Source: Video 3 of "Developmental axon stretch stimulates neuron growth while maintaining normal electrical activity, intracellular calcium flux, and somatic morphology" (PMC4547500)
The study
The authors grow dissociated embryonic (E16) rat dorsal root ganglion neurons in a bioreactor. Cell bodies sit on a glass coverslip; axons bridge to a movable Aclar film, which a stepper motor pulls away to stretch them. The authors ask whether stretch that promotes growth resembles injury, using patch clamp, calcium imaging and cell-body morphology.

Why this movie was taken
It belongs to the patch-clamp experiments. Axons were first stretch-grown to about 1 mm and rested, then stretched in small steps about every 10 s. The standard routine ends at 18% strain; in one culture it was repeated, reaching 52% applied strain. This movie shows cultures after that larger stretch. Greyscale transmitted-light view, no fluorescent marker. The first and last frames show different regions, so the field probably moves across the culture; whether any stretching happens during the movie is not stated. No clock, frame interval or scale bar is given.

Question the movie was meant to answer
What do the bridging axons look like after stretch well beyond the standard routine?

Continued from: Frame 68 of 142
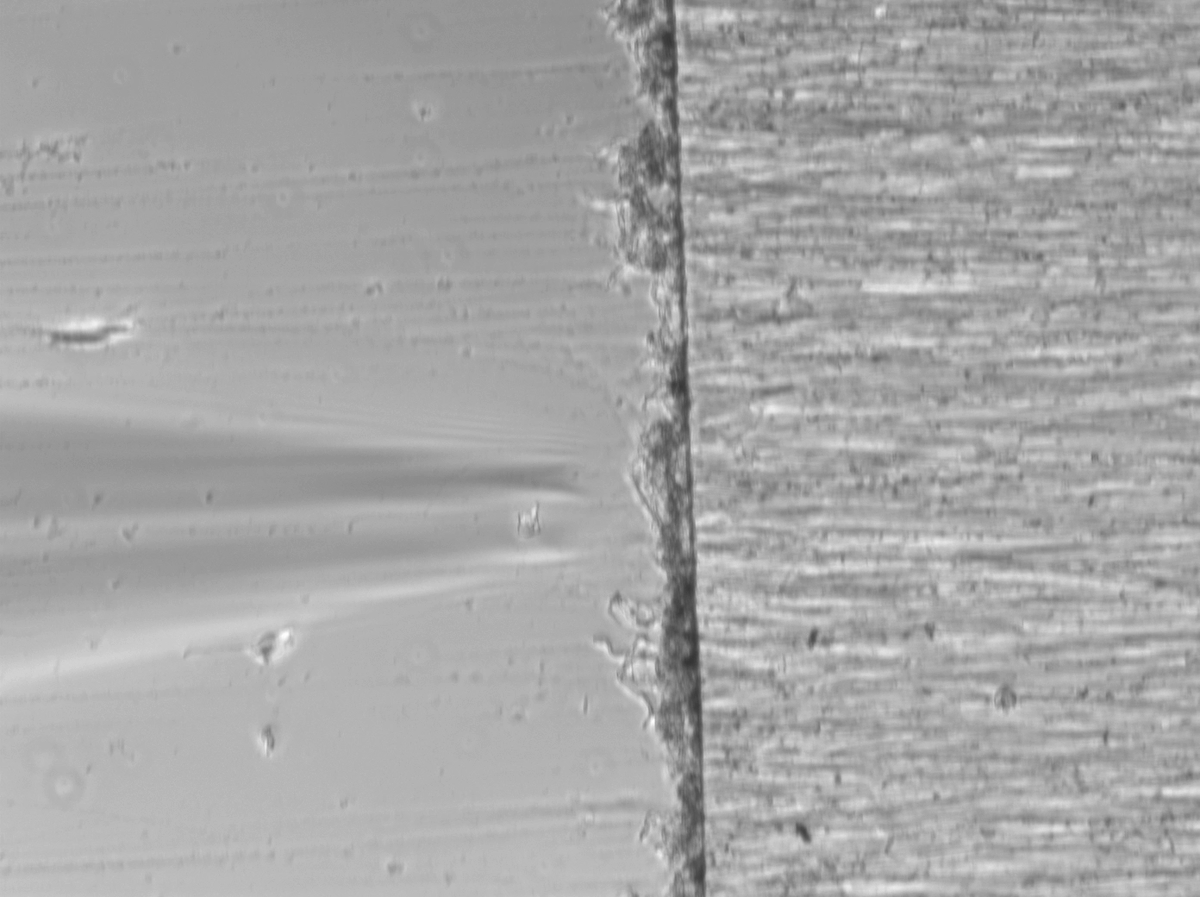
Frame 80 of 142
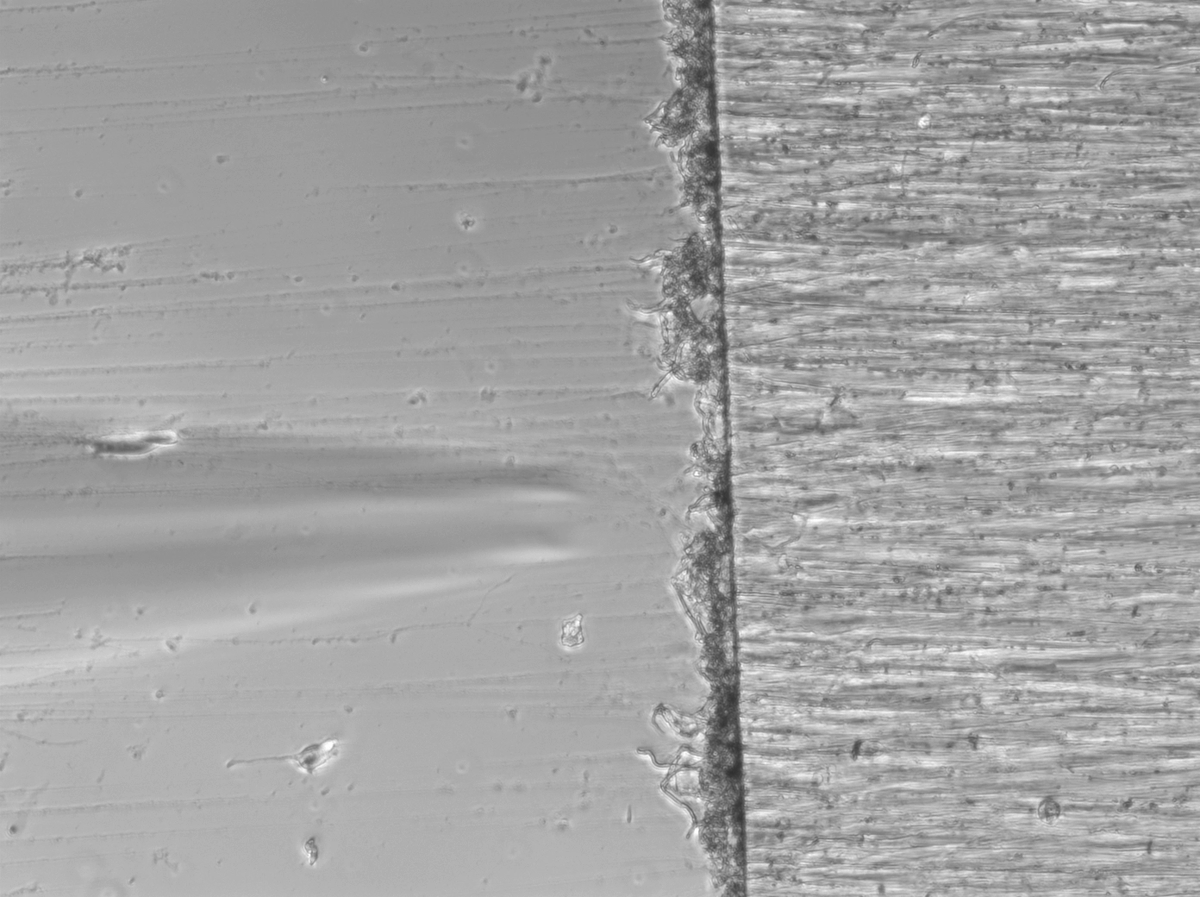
The axons on the film side persist as a dense, aligned mat. As the view settles, the striations resolve into fine filaments, some crossing at shallow angles and carrying granules, which favours packed neurites over film grain alone, though the broad pale streaks could still be surface texture. The granules stay in place, so they do not show swelling under way.

On the bridge, several long shafts run almost straight to the edge, while a few bend near the pipette shadow. The previously shadowed stretch is now largely clear and shows only faint, scattered shafts, so shadow alone did not explain its sparseness. Axon loss, uneven growth or shafts out of focus could all account for it. A small cell there carries a thin, tapered process. It is the same cell seen before the view moved along the edge, with the same process, so nothing has sprouted.

Cells, fringe and film-side specks shift together, quickly and then slowly, so the axons gain no strain. The curled strands keep their loops, with no sign of active recoil.

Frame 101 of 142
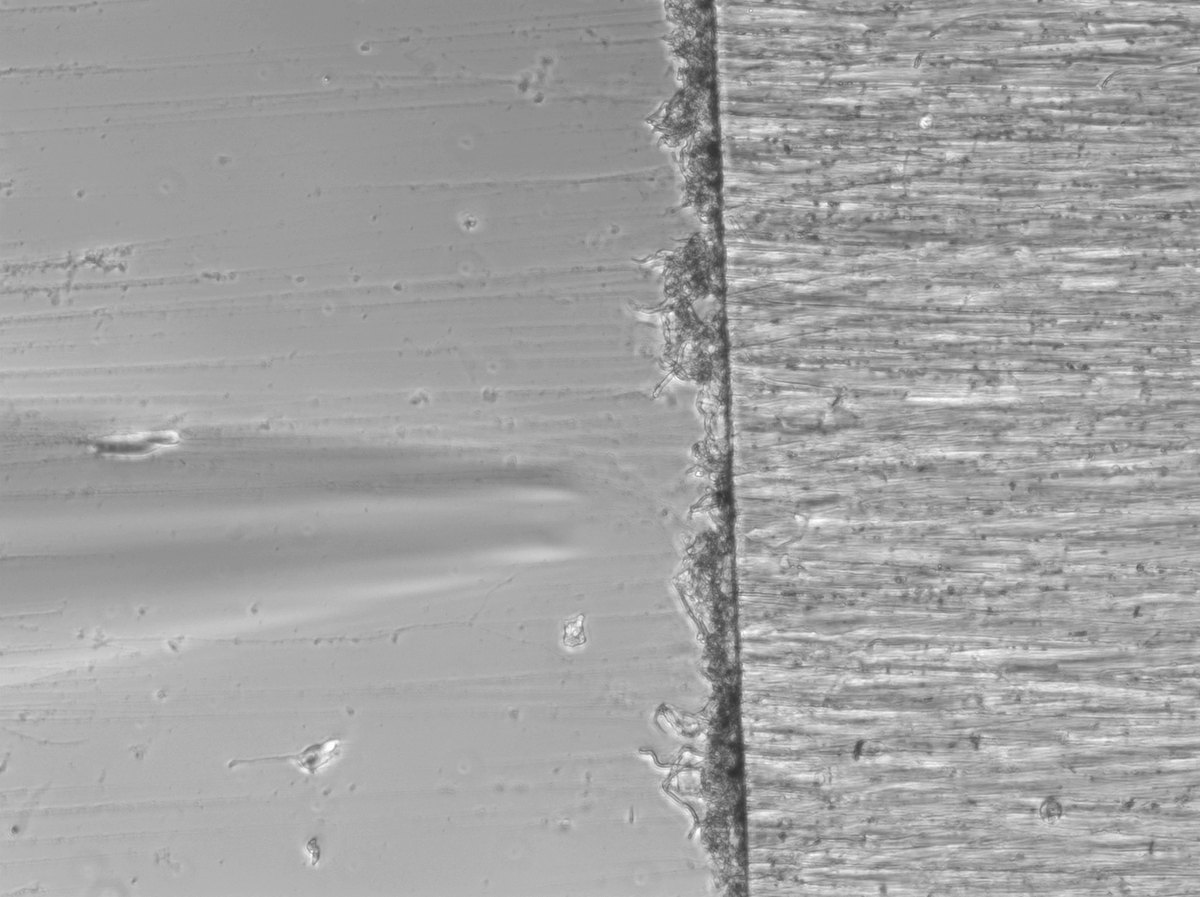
The axons stay mechanically quiet on both sides of the film edge, with no visible growth, recoil or new breakage. Cells on the bridge, the fringe and the film-side specks keep their spacing apart from a tiny common drift, so the film has not been towed. Shafts that reach the edge keep their nearly straight course, and the curled strands hold their loops.

With the view at rest, this is a better test for active injury than the moving stretches. The dark granules on the film-side mat neither enlarge nor travel detectably, and no shaft becomes wavy or beaded. If the granules are varicosities, they formed earlier or change too slowly to register here; adhering debris would look the same. Near the pipette shadow, a granule-lined shaft forks into two fine oblique processes. These could be growth branches or the frayed end of a damaged axon, and neither lengthens, retracts or changes course. The sparse part of the bridge does not thin further, so any axon loss there probably came before this interval.

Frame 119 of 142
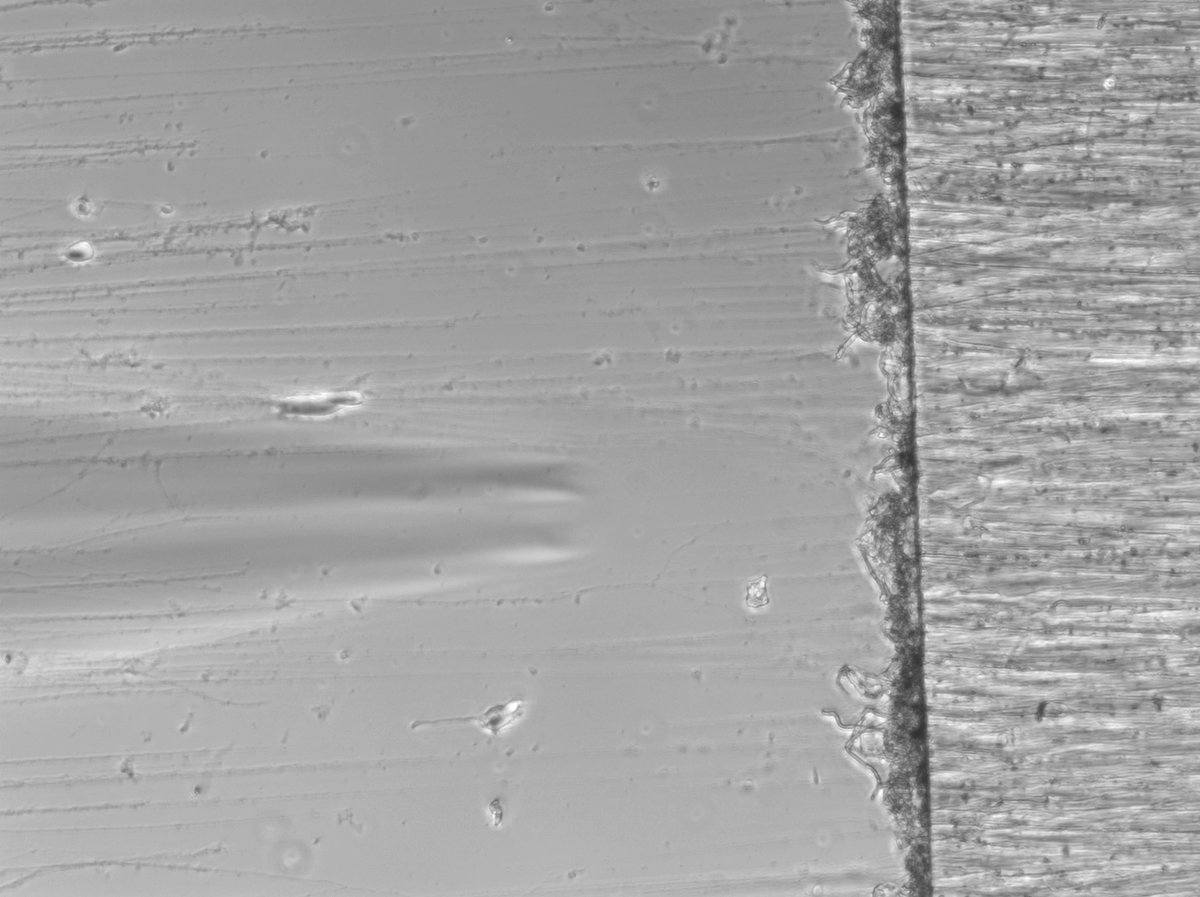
The axons take on no new load here: bridge cells, the fringe and film-side specks rest, then shift together by the same distance as the view backs toward the cell-body side. A tow would have widened the spacing between bridge cells and the film edge, and it stays constant.

The newly exposed bridge nearer the glass carries more distinct, nearly parallel shafts, several lined with dark granules. Many fade toward the film while debris between them stays fairly sharp, which again fits axons climbing out of focus, although thinning or loss near the film remains possible. The granules could be mild varicosities, side protrusions or adhering debris; none is seen forming or becoming a large terminal bulb.

A few fine processes curve or run obliquely near the pipette shadow, so they are probably slack, or side branches outside the main line of tension. The curled fringe keeps its loops, and the film-side mat stays straight and aligned, with no active recoil.

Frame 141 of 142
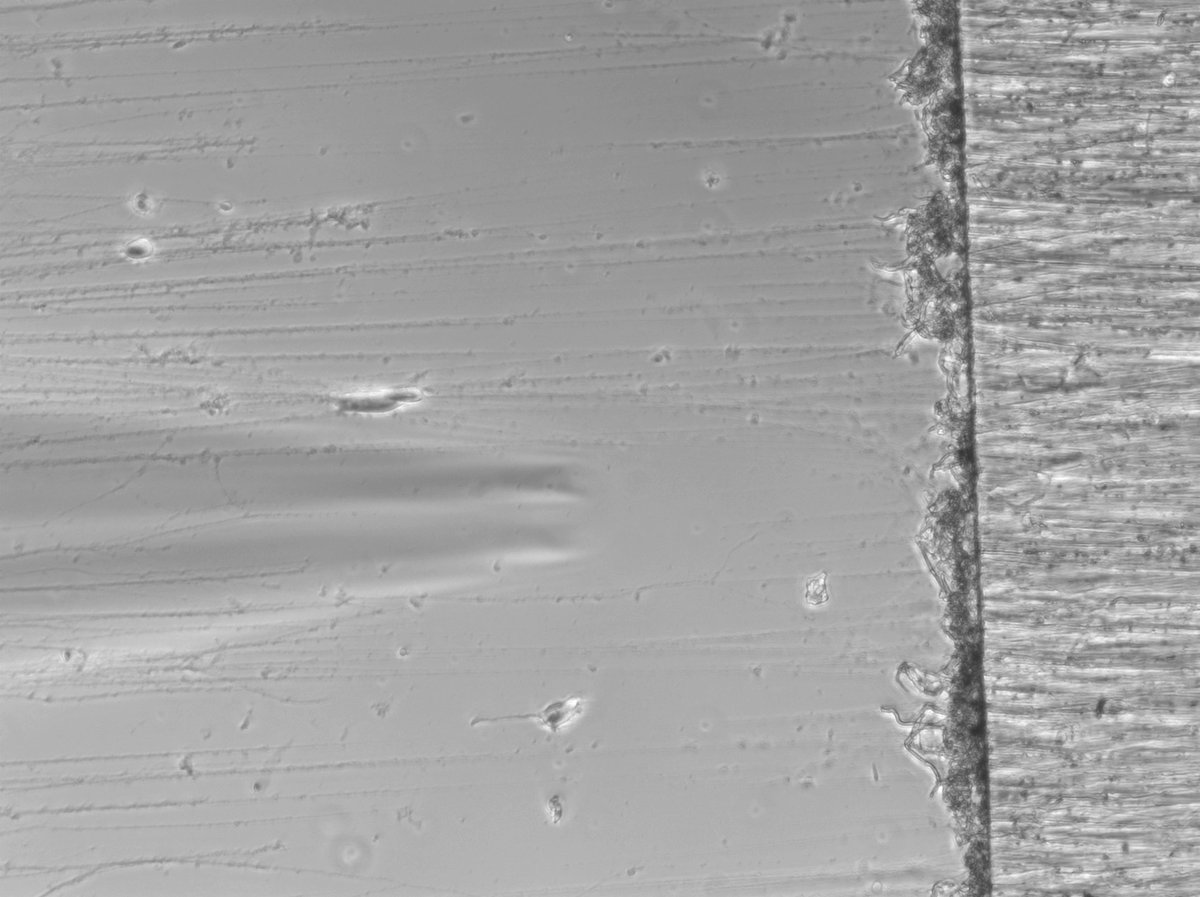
The axons end the movie still bridging glass and film, with no new strain. Bridge cells, the edge fringe and film-side specks shift together early in the interval and then rest, so the view moved slightly farther toward the cell bodies and the film was not towed.

Many granule-lined shafts run long and nearly straight, and several remain traceable close to the edge. A thick granular clump partway across does not end its bundle: thinner shafts emerge beyond it and run on toward the film, so it is probably debris or degenerated material on a bundle that still holds continuous axons. A neighbouring pair of granule-coated shafts does stop bluntly, with no continuation that I can resolve. It could be a severed stump, a degenerating fragment or axons leaving focus. Neither changes its extent, so no breakdown is seen under way. The curled fringe also stays put.

After this large stretch, then, many axons look continuous, without obvious retraction bulbs, and any loss is patchy and of unknown date. Straight outlines are compatible with tolerated stretch but do not prove it: in rat DRG axons stretched far faster to 60% strain, undulations recovered within 1 h and swellings followed by 2 h (PMC10090399). With no pre-stretch view or clock, the outlines cannot show growth, normal excitability or freedom from delayed injury.

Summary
Rat sensory neurons on glass send axons across a gap to what is probably the towed film, so each bridging axon carries tension between two attachments. In other work, slow towing lets axons add membrane and cytoskeleton, while faster strain must be borne elastically or causes damage. No clock is given, so times are frame numbers. At frame 1, a neurite mesh among rounded cell bodies gives way to long, nearly parallel axons. By frame 55 the film edge is in view, with several bundles traceable to it, a ragged fringe and a local tear. From frame 62 the view moves along the edge, and by frame 80 the film-side striations resolve into fine aligned filaments, probably packed neurites. From frames 80 to 141 the view rests, then backs toward the cell bodies. Cells keep their distance from the edge within about 0.1% from frame 55 to 141, so the axons were not towed. Before the edge appears, cells and axon granules on the glass still shift as one, whereas in the study's companion stretch movie neighbouring structures move by very different amounts. No growth, recoil or breakage was seen under way.

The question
Partly answered. Many bridging axons remain long, nearly straight and granule-lined, without obvious large retraction bulbs (frames 1, 55, 80 and 141), and some reach the film edge, so the bridge was not wholly disconnected. Damage is not excluded. A few granule-coated shafts end bluntly partway across (frame 141), one sector is sparse (frame 80), and curled strands fringe the edge. These could be broken axons, but debris, uneven growth or axons leaving focus would look similar. Straightness alone is weak evidence of health, because in fast-stretched DRG axons undulations recovered within 1 h before swellings appeared (PMC10090399). Most shafts cannot be followed from cell body to film. With no pre-stretch view, the movie shows appearance after stretch, not what the stretch changed, and nothing about excitability.

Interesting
First, coarse granular coats stop midway across the bridge (frame 141), but not always with the axon: thinner shafts continue past the thickest clump, while a neighbouring pair of coated shafts ends bluntly. The coat may be debris held where axons lie on the glass, and the blunt end a severed stump; I am unsure. Focal stacks with a membrane dye, and neurofilament or β-III tubulin staining, would show which shafts continue.

Second, gently arcing axons lie beside straight ones; one arc keeps its shape from frame 55 to 141. Neighbours probably carry unequal tension, through different routes, attachments or slack from partial detachment. The shape difference is clear, its cause is not. Tracking single labelled axons through each stretch step, or cutting them with a laser and measuring recoil, would test this.

Third, fine granules line many shafts (frames 1 and 141). They could be varicosities holding stalled cargo, short side protrusions or adhering debris. Specks on bare substrate make debris plausible for some, and granule clusters also lie along axons at the start of the companion patch-clamp movie, so they need not result from the larger stretch. My confidence in any one is low. Imaging mitochondria, APP and actin in stretched and unstretched bridges would separate them.

